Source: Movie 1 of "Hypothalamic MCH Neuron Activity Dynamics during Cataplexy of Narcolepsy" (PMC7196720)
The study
The authors image calcium in melanin-concentrating hormone (MCH) neurons of the lateral hypothalamus in freely behaving orexin knock-out mice, a model of human narcolepsy, to learn how these neurons behave across sleep/wake states and during cataplexy (sudden loss of muscle tone while awake).

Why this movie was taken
It is the undisturbed recording, before any milk or predator odor is given, in an MCH-Cre+/-/Hcrt-/- mouse. Left, grey panel: miniature-microscope view through an implanted GRIN lens; MCH neurons express the calcium sensor GCaMP6s (brighter when calcium rises). Top right: synchronized night-vision video of the mouse in its cage. Lower right: two white traces, the EEG and EMG (presumably EEG above, EMG below), with a vertical line that appears to mark the current time. Text at the bottom names the scored state, e.g. NREM sleep. Calcium was imaged at 5 frames per second; the movie plays at 8x speed. No scale bar or readable clock is visible.

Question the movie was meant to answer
Does calcium fluorescence in individual MCH neurons vary with sleep/wake state in an undisturbed narcoleptic mouse, and if so, how?

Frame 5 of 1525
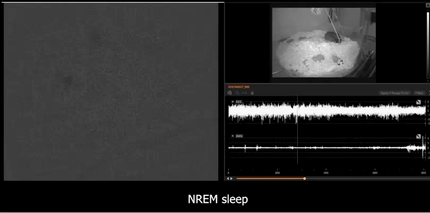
The MCH neurons of this sleeping mouse are mostly quiet. The field through the GRIN lens is nearly uniform, with no distinct bright cell body. A few faint dark patches could be cells below their baseline calcium, but if the image is background-normalized, vessels or processing could produce them too. At the time cursor the EEG is broad and high in amplitude while the EMG is almost flat, fitting the NREM score: synchronized cortex, little muscle activity. The mouse is a compact dark form on the bedding, tethered by its cable.

MCH neurons lie in the lateral hypothalamus, normally among the orexin neurons, and project widely through the brain. Orexin stabilizes wakefulness; without it, this mouse is prone to slip between states and into cataplexy. In other studies, MCH neurons fire most in REM sleep and much less in NREM, and some are active during exploration. Spikes open voltage-gated calcium channels, and GCaMP6s brightens as calcium binds; its slow decay means it reports bouts of firing better than single spikes.

The recording asks whether individual cells change calcium with state when nothing provokes the animal. This near-silent NREM field is the reference. The EMG bursts late in the displayed trace suggest that muscle activity will return, probably an arousal.

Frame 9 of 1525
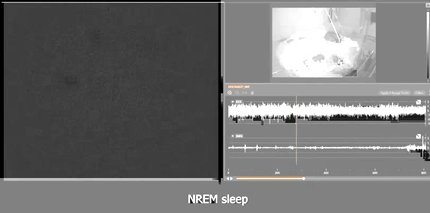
The recording has not yet advanced, so the mouse is still at the same moment of NREM sleep and no MCH cell body stands above the background. The time cursor has not moved, the curled animal is unchanged and the calcium field is a held picture, so this interval adds no evidence that the silence lasts. The sudden brightening of the cage video, traces and caption margin together is a video-encoding change, not a change in the animal or its neurons.

The two faint dark patches stay where they were, as a held picture requires, so their slight changes in outline do not show calcium falling, and whether they are cells or vessels remains open. "Quiet" here means only that no neuron in view carries a large calcium load at this one moment. GCaMP6s could still miss sparse single spikes. Low excitatory drive in this state is the probable reason.

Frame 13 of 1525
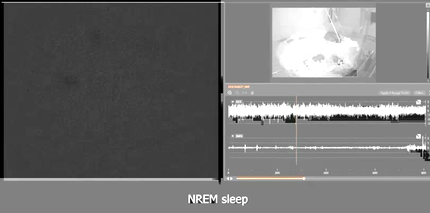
The mouse and its MCH neurons are still shown at the same instant of NREM sleep: the time cursor has not moved, so the unchanged posture, the absence of bright cell bodies and the persisting dark patches say nothing about how long the silence lasts. At the cursor the EEG is high in amplitude and the EMG low, fitting cortical synchrony with quiet muscle.

The trace adds some context. A small EMG deflection lies about 20 s before the cursor, if the axis is in seconds, and the EEG narrows briefly beside it before regaining its amplitude. A twitch with a brief loosening of cortical synchrony, probably a short arousal within sleep, would fit. It came before the calcium record shown here, so these frames cannot say whether any MCH neuron responded to it.

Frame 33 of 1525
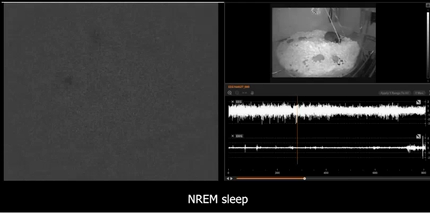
The system is still held at one moment of NREM sleep, so the MCH silence is no better supported than before. The cursor has not moved, the calcium field repeats the same noise pattern, and the mouse is motionless because the picture is. The sharper look of the dark patches comes with the return of normal video contrast, so it is not evidence of falling calcium.

With trace contrast restored, the EEG narrowing about 20 s before the cursor, if the axis is in seconds, is clearer, and it sits beside the small EMG deflection. Cortical synchrony probably loosened for a few seconds and then returned, as in a brief arousal. By the cursor the EEG is large again and the EMG nearly flat, so the mouse had already settled back into NREM when the calcium record begins.

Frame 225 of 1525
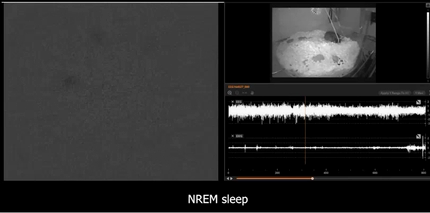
Two MCH neurons give very weak, brief calcium rises within about half a minute of NREM sleep, while the rest stay silent. The record now runs: the cursor moves on by roughly 30 s, if the trace axis is in seconds. About 20 s after it starts to move, a compact spot near the edge of the field brightens faintly for about 4 s, with a fainter lightening beside one of the dark patches. As it fades, a second spot on the same side, farther down, glows for a few seconds. Both are cell-sized, so small firing bouts in slightly defocused cells fit better than noise, though a single sighting of each leaves doubt.

The field is otherwise dark for many GCaMP6s decay times, so a strong bout in any other focused cell should have stood out. NREM silence is therefore real for most cells but not complete.

The mouse keeps its curled posture, the EMG stays nearly flat and the EEG holds its high amplitude. Ahead of the cursor, the EEG narrows while the EMG remains low. This could mark a passage toward REM sleep, when MCH neurons are most active in other studies, but amplitude alone cannot establish it.

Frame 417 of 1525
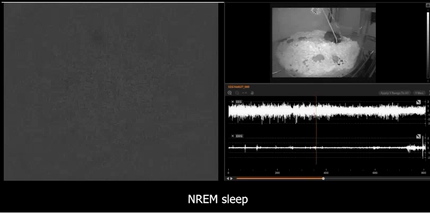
Two MCH neurons fire weak bouts while NREM sleep continues. The upper cell near the edge of the field, which flickered before, brightens about 22 s into the interval, is strongest near 27 s and stays above baseline for about 14 s in all, if the trace axis is in seconds. That is longer than a brief burst alone would give, so continued or renewed firing probably sustains it. The lower cell glows faintly about 3 s in and again while the upper one is lit, peaking a few seconds after it. Return to the same two sites makes noise unlikely. The other neurons show no clear rise, so activity is sparse rather than a population response.

One of the two dark patches fades late into the background while the other persists. It fades as the head and cable shift slightly, so tissue movement under the lens or background correction is as plausible as a cell returning to baseline.

The mouse twitches slightly near the start and near 41 s, each with at most a tiny EMG deflection, and otherwise stays curled with a high-amplitude EEG. The stronger calcium rise falls between the twitches and comes with no sign of a state transition.

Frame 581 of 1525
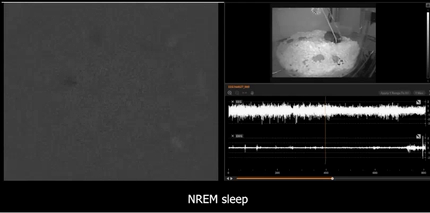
The same two MCH neurons become active together, and more strongly, while the mouse stays in NREM sleep, so this state is not uniformly silent for these cells. Both rise within about 6 s and flare three times, near 8, 13 and 19 s, before going dark by about 24 s, if the trace axis is in seconds. The upper cell lights again near 34 s and is now fading, while the lower one has come back more clearly. Shared timing over repeated flares suggests short firing bouts from a common input, reported by GCaMP6s, with each cell answering at its own strength. Most of the field stays dark, so recruitment is still sparse.

The faded dark patch has returned, so its earlier loss was temporary and does not favor a cell over background correction.

The mouse makes one slight shift about 25 s in, when both cells are already dark, so movement does not explain their flares. The EMG is otherwise low. The EEG is still large at the cursor and narrows only some 25 s ahead. The cells may be responding to the approach of REM sleep, but the scored state remains NREM.

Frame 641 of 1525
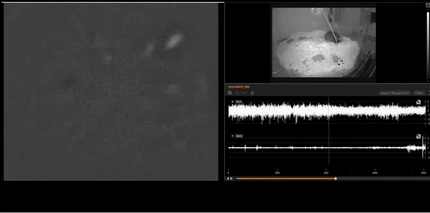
Several MCH neurons become active together as the mouse leaves scored NREM sleep, probably entering REM. About 3 s into the interval the upper cell of the earlier pair flares with a broad central glow, probably from out-of-focus cells or neuropil. The upper cell then fades almost completely and returns within about 14 s, if the trace axis is in seconds. It is now brighter than any cell so far, and a smaller neighbour and about three fainter cell-sized spots have appeared within the last 2–3 s. Repeated firing bouts that load GCaMP6s with calcium, and wider recruitment by a shared excitatory drive, would explain this.

The lower cell flared just before this and has faded as the upper one peaks, so the two are less tightly coupled than I suggested; each probably has its own threshold or inputs.

The NREM label has gone but no new state is named. The EEG is still large at the cursor and narrows within about 15 s ahead, while the EMG stays flat and the mouse stays curled, which favors an approach to REM over waking. In other work MCH neurons are most active in REM and in the pre-REM transition [PMC9513178]; recruitment before any REM score fits that.

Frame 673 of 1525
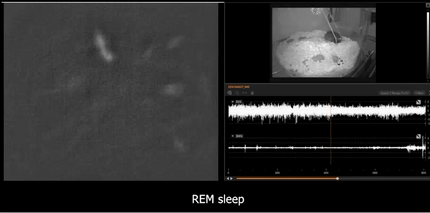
The mouse is now scored in REM sleep, confirming the earlier reading, and its MCH neurons are active in a shifting sequence rather than in unison. Over about 7 s, if the trace axis is in seconds, a previously faint elongated source strengthens, dips briefly and becomes the brightest in the field. It could be a soma with its proximal dendrite or two adjoining cells. The earlier dominant neuron and its small neighbour fade meanwhile. A cell below them peaks early and stays partly lit, and another farther down lights, fades and returns. GCaMP6s is probably reporting repeated firing bouts, with REM-related drive shared but each cell's timing set by its own inputs and excitability.

The elongated source lies on one of the two persistent dark patches, and the site of the other now lightens faintly. Both patches therefore coincide with sources that can brighten, which favors neurons previously below a normalized baseline over vessels.

The flat EMG and unmoved posture fit REM with muscle atonia, and the EEG narrows within seconds of the cursor. Activity began before the score changed, but this timing cannot show whether these cells help drive REM or follow its onset.

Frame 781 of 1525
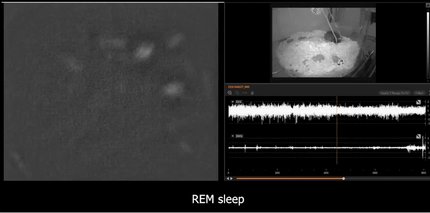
During REM sleep the MCH neurons fire in waves, with a broad shared bout, smaller partial bouts, a brief lull and a second large bout. Within about 3–4 s, if the trace axis is in seconds, the elongated source peaks with a compact neighbour, cells across the field and a diffuse central glow, probably out-of-focus cells or neuropil. Most fall to less than half within another 3 s. The elongated source and the outer and side cells then flicker again in smaller groups for about 10 s, while a broad cell on the opposite side decays slowly throughout. Near 17 s only that broad cell is clearly lit. The compact and outer neurons and the cell farthest down then light within about a second of each other, the side cell a few seconds later, and the elongated source stays dim. "Rather than in unison" was therefore too strong: many cells can fire together, probably through shared phasic input, with membership changing between bouts.

A fine process briefly extends from the elongated source, suggesting a neurite, though its two lobes still allow adjoining cells. Dark halos form around bright cells, so filtering could also explain the dark patches.

The EEG is now lower in amplitude, with flat EMG and unmoved posture, so these waves occur within REM without visible movement.

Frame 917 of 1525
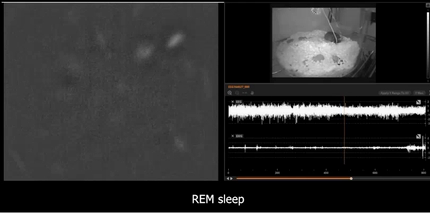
A small, changing group of MCH neurons carries the activity through about another 30 s of REM sleep, if the trace axis is in seconds. The compact neuron flares repeatedly: it dims, recovers near 8 s as the elongated source, the side cell below and the outer neuron also brighten, almost vanishes near 13 s, peaks near 21 s, and dims and partly recovers again. Its outer neighbour nearly disappears early, then brightens with several of these flares and is now the brightest cell. The cell farthest down often joins them. The side cell drops out after the first joint flare and does not return. GCaMP6s probably reports renewed firing each time, from input shared by the compact, outer and lower cells.

The bouts are smaller and closer together than before, with two short lulls, so wave-like firing continues with few cells taking part. A thin streak beside the elongated source outlasts its broad glow, so it may belong to a different cell.

The low-amplitude EEG, flat EMG and still posture persist, so this turnover in active cells needs neither a state change nor visible movement.

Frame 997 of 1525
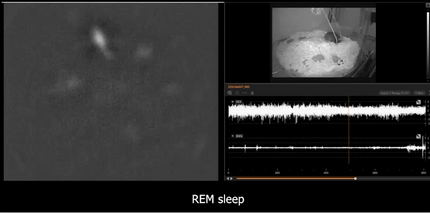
The MCH population falls nearly silent within REM and is then recruited again as a group. The compact and outer neurons, both lit before, fade within about 3 s, if the trace axis is in seconds, so their firing probably stopped together and GCaMP6s calcium decayed. For roughly another 6 s only weak single-cell activity remains, first in the outer neuron and then in the cell farthest down. The elongated source, the compact neuron, the side cell below the outer neuron and a lower central cell then all begin to rise within about a second and peak about 2 s later. A synchronous excitatory input, or release from shared inhibition, would explain this. REM here contains both wave-like and overlapping activity.

Membership still differs: the outer neuron barely joins, while the elongated source stays lit as the compact one drops out and returns. The elongated source's tail fades and reappears as its body dims and recovers, favouring a soma with a neurite. A broad cell now brightens at the second former dark-patch site, supporting a neuron there.

EEG, EMG and posture show no matching change.

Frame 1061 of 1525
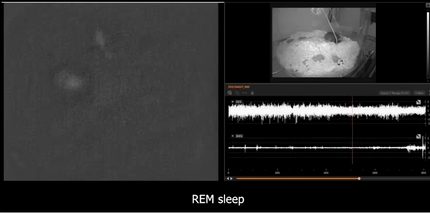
The MCH neurons complete another shared bout within REM, then drop out one by one. Over about 8 s, if the trace axis is in seconds, the elongated source, the compact neuron, the side cell below it, the lower central cell and a broad cell on the opposite side strengthen to a joint peak, so a common drive probably builds over seconds. Within the next 3 s the compact and lower central cells almost vanish and the side cell dims, as expected if firing stops and GCaMP6s unbinds calcium. The broad cell fades much later and is now the brightest, probably because it keeps firing or carries a larger calcium load.

The lower end of the elongated source brightens late, separates into a small knob and briefly matches the fading body. This weakens my soma-with-neurite reading: a second, adjoining cell is plausible again, though a dendrite with its own calcium kinetics could also do this.

Low-amplitude EEG, flat EMG and still posture persist, so this decline does not mark the end of REM.

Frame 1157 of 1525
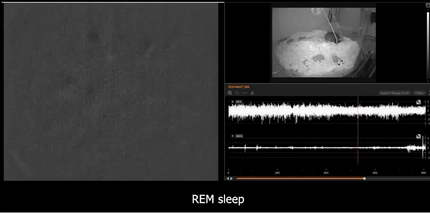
The MCH neurons give one more small shared bout within REM, pass activity to a different group, then fall nearly silent together. About 5 s in, if the trace axis is in seconds, the elongated source relights with the compact neuron, the side cell and the cell farthest down, all starting within about a second, and they fade over the next 4–5 s. The broad cell barely responds and goes on decaying, fitting a large residual calcium load. Once the elongated source is dark, the outer neuron, which barely joined the last shared bout, lights up on the opposite side near 11–14 s, with the compact neuron faintly beside it. The cell farthest down flares as the outer neuron goes out, and then follows. Shared input explains the first bout; competing inhibition or separately timed inputs could explain the handover.

The small knob glows faintly after the elongated body has gone dark, further favouring an adjoining cell over a neurite. Dark patches return close to the cells that were just active but slightly offset from them, so background correction remains as plausible as low calcium.

EEG, EMG and posture barely change, so this lull is not evidence that REM is ending.

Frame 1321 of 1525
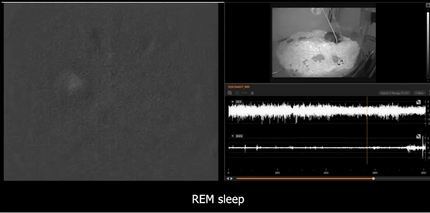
The MCH neurons come out of their joint silence still in REM, but now in smaller groups that take turns. Within about 4 s, if the trace axis is in seconds, the side cell flickers and a new cell on the opposite side flashes with a diffuse central glow, probably out-of-focus cells or neuropil. The outer neuron and the cell farthest down follow, the lower one strongest near 9 s, and all fade by about 12 s. A narrow cell beside the compact neuron then brightens almost alone, peaks near 21 s, dips and flares again near 28 s. It is a separate neuron: its centre lies next to the compact cell, which stays dark. As it weakens, a broad cell with a narrow tail flares across the field with a central glow. By the end its rounded body is moderately lit and the narrow cell only faintly. Separately timed inputs would explain this rotation, as would mutual inhibition.

The tail fades before the body, as a thin neurite clearing calcium quickly might, though a neighbouring cell could also do this. The broad cell lit a spot overlapping a dark patch, weakly favouring a neuron below baseline there.

The narrow EEG, flat EMG and still posture persist. The EEG widens about 50 s ahead, perhaps marking the end of REM.

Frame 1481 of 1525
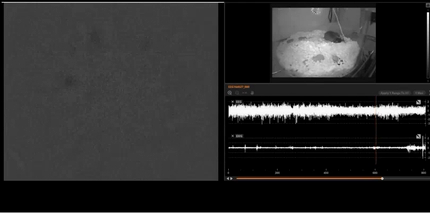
The mouse comes out of scored REM sleep, and its MCH neurons have already fallen nearly silent. In the first 8 s, if the trace axis is in seconds, the narrow cell flares again alone as the broad cell goes dark. The compact and outer neurons then light together near 8 s, with the cell farthest down joining briefly, and both flare again before the outer one peaks near 16 s. It fades last, by about 22 s. Only dim, diffuse glows follow. Probably excitatory drive falls or inhibition rises as REM ends, but similar lulls occurred within REM, so silence alone cannot mark the exit.

The mouse abruptly shifts and its body lengthens about 27 s in, some 5 s after the last clear MCH activity, with a small EMG rise near the cursor. The REM label lasts another 9 s or so. Atonia has probably lifted in a brief arousal while REM was still scored, although no new state is named. MCH activity declined before visible movement, so movement did not cause it.

A dark patch now overlaps the broad cell's site with no bright cell nearby, favouring low calcium or a raised temporal baseline over a spatial halo.

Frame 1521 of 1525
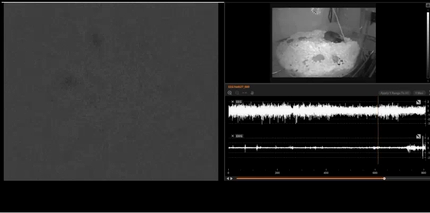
One MCH neuron, the outer one, fires a brief bout after the REM score has ended, while the rest of the population stays silent. It is bright within about 2 s, peaks near 3 s and is gone by 7 s, if the trace axis is in seconds. A short burst followed by GCaMP6s decay fits. This is the cell that was also most active in scored NREM, so it seems to need less drive than the others. No neighbour joins, so the shared input that recruited groups in REM has probably waned.

The mouse is still as the calcium rises. It makes a slight, reversible body shift about 2–3 s after the peak, when the signal is already falling, so movement did not trigger the bout. EMG is low again after its small rise and the EEG widens at and just beyond the cursor, suggesting a brief arousal settling back toward NREM, though no state is named.

Across this recording, MCH calcium is sparse in NREM and richest in REM, yet neither state is all-or-none: of eight sources followed, about three are lit on average in REM against about one third of a source in NREM. No cataplexy is scored, so the recording cannot address it.

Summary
MCH neurons in the lateral hypothalamus load GCaMP6s with calcium when they fire, so brightness reports firing bouts over seconds. The opening is a held picture; times below run from when the time cursor starts to move and assume the trace axis is in seconds.

The mouse began in NREM sleep, with a high-amplitude EEG, low EMG and most MCH cells dark. Two cells were exceptions: they flickered weakly near 0.4 min, glowed near 1 min and flared together at about 1.4 min. Several cells then became active near 2.1 min, as the NREM label went, before the REM label at about 2.2 min and before the EEG visibly narrowed.

Through roughly three minutes of REM, neurons fired in shared bouts, overlapping runs and alternating groups, separated by lulls, while the EMG stayed flat and the body still until the last seconds. Common excitatory drive with cell-specific inputs or inhibition would probably explain this. Activity fell before the mouse shifted, and the mouse shifted about 9 s before the REM label disappeared. The outer neuron then fired alone, and the field was quiet at the end, near 5.5 min.

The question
Partly answered: in this mouse, MCH calcium does vary with sleep state. Of eight sources followed, about three are lit on average in REM and about one third of a source in scored NREM. Frames 5–33 show one held NREM moment, 225–581 sparse NREM activity confined almost entirely to two cells, 641–673 recruitment around REM entry, 781–1321 repeated REM bouts, and 1481–1521 the decline around REM exit. Individual cells differ in timing and participation, and neither state is all-or-none. This agrees with other work, where MCH neurons are most active in REM and the pre-REM transition and sparse in NREM [PMC9513178].

The movie covers only one NREM–REM passage in one animal. It includes no scored wakefulness or cataplexy and no orexin-intact control. It therefore cannot compare waking with sleep, show reproducibility, or say what is specific to narcolepsy. In the companion milk recording some MCH cells are also bright while the mouse moves about, so REM need not be their only active state.

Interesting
First, two dark patches seen in NREM (frames 5, 225) match two sources that are bright in REM (673, 1061) and dark again at the end (1521). They are probably neurons below a normalized baseline. I am moderately sure of that, but darkness relative to a baseline that may include REM does not show that calcium actively falls in NREM, and background filtering could contribute. Test with raw fluorescence and a calcium-independent reference label.

Second, MCH cells take turns within REM (917–1321), suggesting subgroups with different inputs or mutual inhibition. The elongated, side and lower central sources tend to rise together, the outer and compact cells form another loose set, and a narrow cell beside the compact one fires mostly alone. Moderately sure of the turnover, unsure of its cause. Extract single-cell traces over many REM episodes, test against time-shuffled data, then block local GABA signalling.

Third, two cells fire well before REM is scored (225–581), several more join just before it (641), and the population quiets before the body moves (1481). MCH activity might anticipate transitions, but scoring delay or chance could explain this, so I am unsure. Align many transitions to EEG spectra and EMG, then silence MCH cells optogenetically just before REM entry.

